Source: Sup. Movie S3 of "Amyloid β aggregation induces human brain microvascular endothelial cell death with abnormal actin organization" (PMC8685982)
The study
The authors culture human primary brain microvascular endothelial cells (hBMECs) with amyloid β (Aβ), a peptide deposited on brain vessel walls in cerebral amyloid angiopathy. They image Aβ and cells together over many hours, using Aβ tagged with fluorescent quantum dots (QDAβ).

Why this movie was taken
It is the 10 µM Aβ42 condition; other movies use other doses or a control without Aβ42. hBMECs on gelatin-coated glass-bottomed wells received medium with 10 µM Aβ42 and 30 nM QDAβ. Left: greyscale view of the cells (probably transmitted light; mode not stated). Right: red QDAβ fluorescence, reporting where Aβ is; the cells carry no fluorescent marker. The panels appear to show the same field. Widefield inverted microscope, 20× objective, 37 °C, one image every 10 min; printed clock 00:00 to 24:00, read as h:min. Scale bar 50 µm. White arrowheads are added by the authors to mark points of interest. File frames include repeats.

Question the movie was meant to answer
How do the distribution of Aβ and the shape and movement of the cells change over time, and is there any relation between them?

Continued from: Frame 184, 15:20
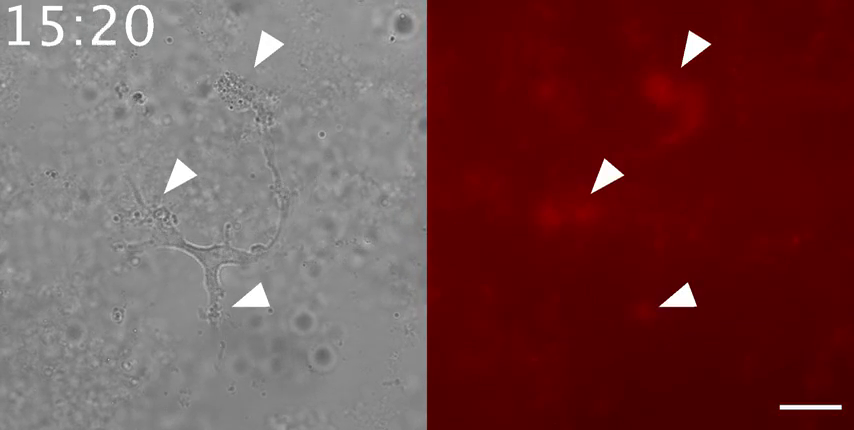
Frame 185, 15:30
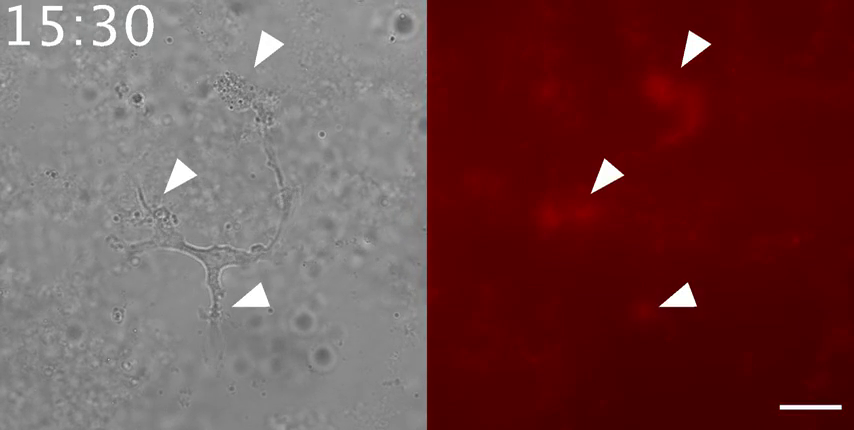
The endothelial cell is exchanging small extensions at its edges while its main anchors hold. The short spur on the body's upper edge, about 15-20 µm long at 15:20, is gone, leaving a slightly ruffled margin. It was probably an exploratory protrusion that failed to adhere and was drawn back. At the tail neck, several fine strands now fan out roughly 25 µm beyond the granular knot, replacing the single detached-looking strand. They could be new filopodia or a thin protrusion, or retraction fibres exposed by slight withdrawal. Because the knot barely moves, new protrusion seems somewhat more likely. The lower side branch keeps its reach and ends in a clearer small knob, while the process beyond the Aβ-bearing streak is thicker and sharper.

Aβ does not redistribute: QDAβ keeps its foci at the streak, knot, large deposit and hook. The new fan starts at an Aβ-bearing site, but the lost spur had no clear QDAβ; one such pairing cannot show that Aβ promotes protrusion or anchorage.

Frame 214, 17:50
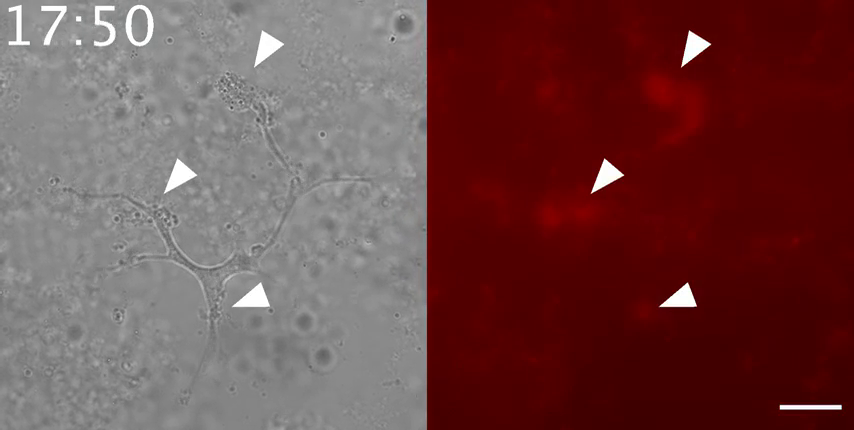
The endothelial cell enters an outward-growing phase, sending out three long, thin processes while its older anchors hold. The short process beyond the Aβ-bearing streak shrinks away by 16:30 as the body and arm tighten into a smooth arc. By 17:00 a new branch about 50 µm long leaves the arm's elbow, which becomes angular, as if pulled outward. The tail-neck fan develops into a tail of roughly 70 µm, supporting new protrusion there at 15:30. Between 17:00 and 17:30 another process extends past the streak, reaching about 70 µm. Actin-driven tips probably attach and load the cell with tension; its central arc shifts some 15 µm toward the tail. The lower side branch lengthens, then pulls back.

QDAβ foci keep their places, and the three arrowed sites brighten only slightly, by roughly 5-15%. The clearest local change is where the process past the streak ends: the faint, pre-existing QDAβ patch there brightens by about a third and stretches toward the cell as the tip arrives. The process may be pulling on Aβ or collecting it, although the signal is weak and had begun to rise before contact. The elbow branch reaches no clear focus, so guidance by Aβ remains unproven.

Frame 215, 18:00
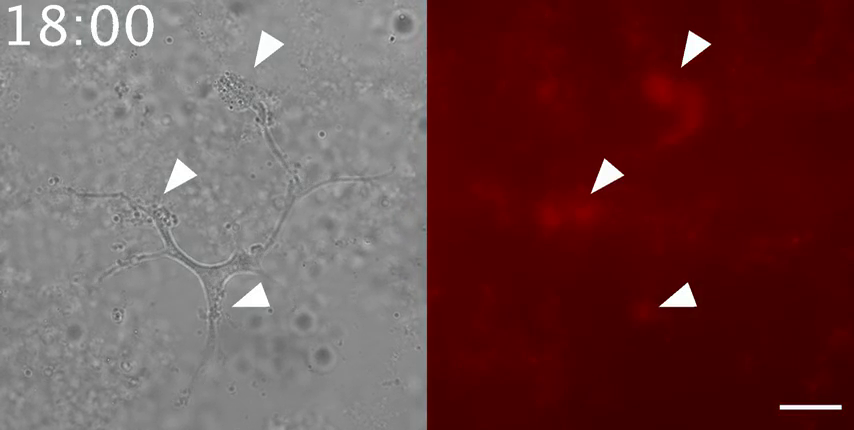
The endothelial cell keeps growing outward, mainly through the branch from the arm's elbow and the lower side branch. The elbow branch gains roughly 15-20 µm of visible length and ends in a thin, slightly upturned tip, consistent with continued actin-driven extension. It now runs into the body-side arm as one smooth curve, while the segment to the large Aβ deposit joins from the side. The sharp elbow of 17:50 has relaxed, probably because tension now runs more evenly along the new branch, or because cytoplasm has filled the corner.

The lower side branch, which had pulled back, re-extends by about 15 µm as a slimmer, curved process. The tail and the process past the Aβ-bearing streak hold, so this growth is not visibly paid for by losing another anchor.

QDAβ keeps its foci at the large deposit, hook, streak and tail neck. Neither growing tip reaches a clear Aβ focus, so nearby visible deposits are not required for extension.

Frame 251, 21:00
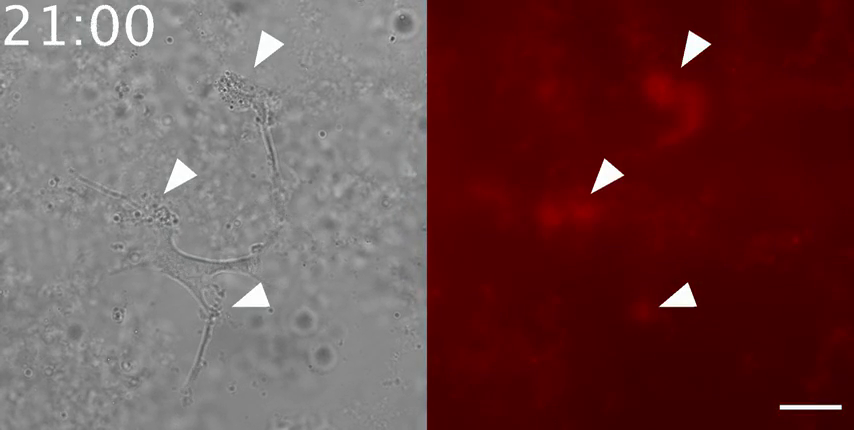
The endothelial cell loses its newest free extensions while its links to Aβ-bearing sites last longer. The elbow branch that was growing at 18:00 collapses to a stub by 18:30 and is gone by 19:00, so it was exploratory. The arm to the large deposit then straightens and thickens, probably as tension and cytoplasm return to it. A thin spur rises from the body, reaches about 60 µm by 20:00 and is withdrawn by 21:00; a faint process on the body's right also fades. After 20:00 the body and lower side branch flatten into a broad sheet with taut concave edges, suggesting spreading between anchors. The tail becomes sharper, while the lower arm and the link to the streak grow faint.

QDAβ stays in place at the large deposit, hook, streak and tail neck but brightens there by roughly 15%, against little change at the isolated clump, so Aβ is still accumulating at sites the cell holds. The elbow branch and spur reached no clear focus and each lasted about two hours. The process past the streak, which ended on a QDAβ patch, is still out after more than three hours, although its end has swung away from the patch. This favours an association between Aβ and durable anchorage. Since the cell itself carried some Aβ to these sites, however, cause remains unproven.

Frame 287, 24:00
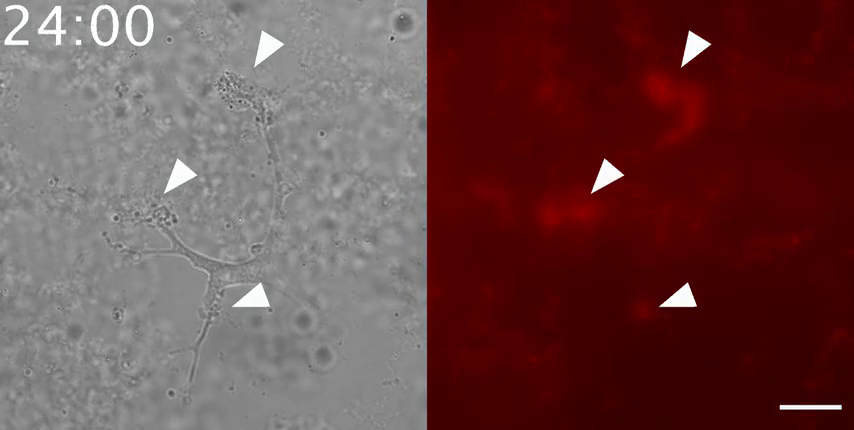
The endothelial cell keeps trying and withdrawing extensions while its links to the three Aβ-bearing sites persist to the end. The roughly 65 µm process beyond the streak is gone by 21:30, although it had ended on a QDAβ patch earlier, so contact with Aβ does not make a process permanent. A fine side branch is clear at 22:00, shortens by 22:30 and is lost by 23:00, as the link to the streak thickens; this reverses the fading I noted at 21:00. A new side branch then extends and by 24:00 is thick and knob-ended, consistent with actin-driven regrowth. The body gathers into a narrower, taut branched form, and the gap beside the tail neck closes. The tail puts out short spurs, and the arm to the large deposit thins around 23:00 but stays traceable.

QDAβ stays in place at the large deposit, hook, streak and tail neck, with no clear new focus. These sites brighten by another 10-15%, but so does the isolated clump, so this late gain is not specific to the cell. Aβ mobility therefore belonged mainly to the first half, and the later cell remodelled around fixed, slowly growing deposits. This supports durable attachment near Aβ, but one cell in this condition cannot show that Aβ causes it.

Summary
Brain endothelial cells move by extending actin-driven protrusions, gripping the substrate, and pulling with actomyosin. At 00:00 QDAβ is nearly diffuse. The ring-like outline first widens, then folds by 03:10 into what is most likely one cell with a nucleus. It opens into a C by 05:30 and draws out long processes by 08:30. One thread breaks at 08:40 and leaves a remnant on a distant clump. During this time Aβ collects in foci. Several move with the cell, including the large deposit, mainly before 05:30, and the body and side-tip foci up to 13:00. Thereafter QDAβ stays at three main sites (the large deposit with its hook, the side streak and the tail neck) and slowly brightens while the diffuse glow keeps falling, as expected if Aβ passes from the medium into deposits. The body travels roughly 100 µm between 03:10 and 10:00 but stays within about 20 µm after 13:00. It remodels around the three sites, free branches repeatedly extend and collapse, and a branched, taut cell remains at 24:00. A granular carpet, absent at first and spreading from about 04:00-08:00, covers much of the substrate, with mottled QDAβ around the main foci. It is probably settled Aβ, although debris may contribute.

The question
Partly answered. Aβ changes from diffuse (00:00) to local foci (05:30), then to persistent, growing deposits joined to the cell (13:10, 15:20, 24:00). The cell changes from a ring to a branched form, and its movement becomes confined. The authors' legend reads the arrowed sites as points where Aβ aggregates anchor the cell to the plate. In the control movie without Aβ42, a cell also forms rings and C shapes, so those shapes need no Aβ. That cell stays mobile, covering over 100 µm after 13:00, re-spreads broadly and meets no granular carpet. Confinement and the lasting branched form are therefore the better candidates for an Aβ effect. The spatial relation supports this: some Aβ moves with the cell until about 13:00, and later the longest-lasting links end at or pass through Aβ-bearing sites. It is not strict, since early retraction had no visible deposit at its edge, later branches grew without one, and a process that had ended on a QDAβ patch was still lost by 21:30. One cell per condition cannot prove cause. Dim, blurred QDAβ also cannot separate surface-bound from internalised Aβ.

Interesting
1. Smooth areas beside the cell's concave edges at 13:10 and 24:00 carry little of the granular carpet. The cell may sweep, take up or shield the substrate from aggregates. Confidence is moderate for the pattern and low for the cause, because other smooth areas lie away from the cell. Test: map cell tracks against Aβ-antibody staining, with and without uptake inhibitors.

2. The QDAβ hook follows the former arm, stays when the arm nearly vanishes at 12:00 and keeps brightening, roughly doubling from 10:00 to 24:00; a process later retraces that path. The cell may leave Aβ on membrane remnants that seed further aggregation and guide regrowth. Confidence is high for retention and brightening, and low for seeding or guidance. Test: membrane dye with confocal imaging, then selective removal of remnants.

3. Links to Aβ-bearing sites outlast free branches, and the body stops travelling once three such links exist, perhaps because aggregates strengthen adhesion. Confidence is moderate for the association and low for the cause, since the cell itself brought Aβ to some sites. Test: patterned Aβ versus inert particles, with paxillin imaging and traction measurements.

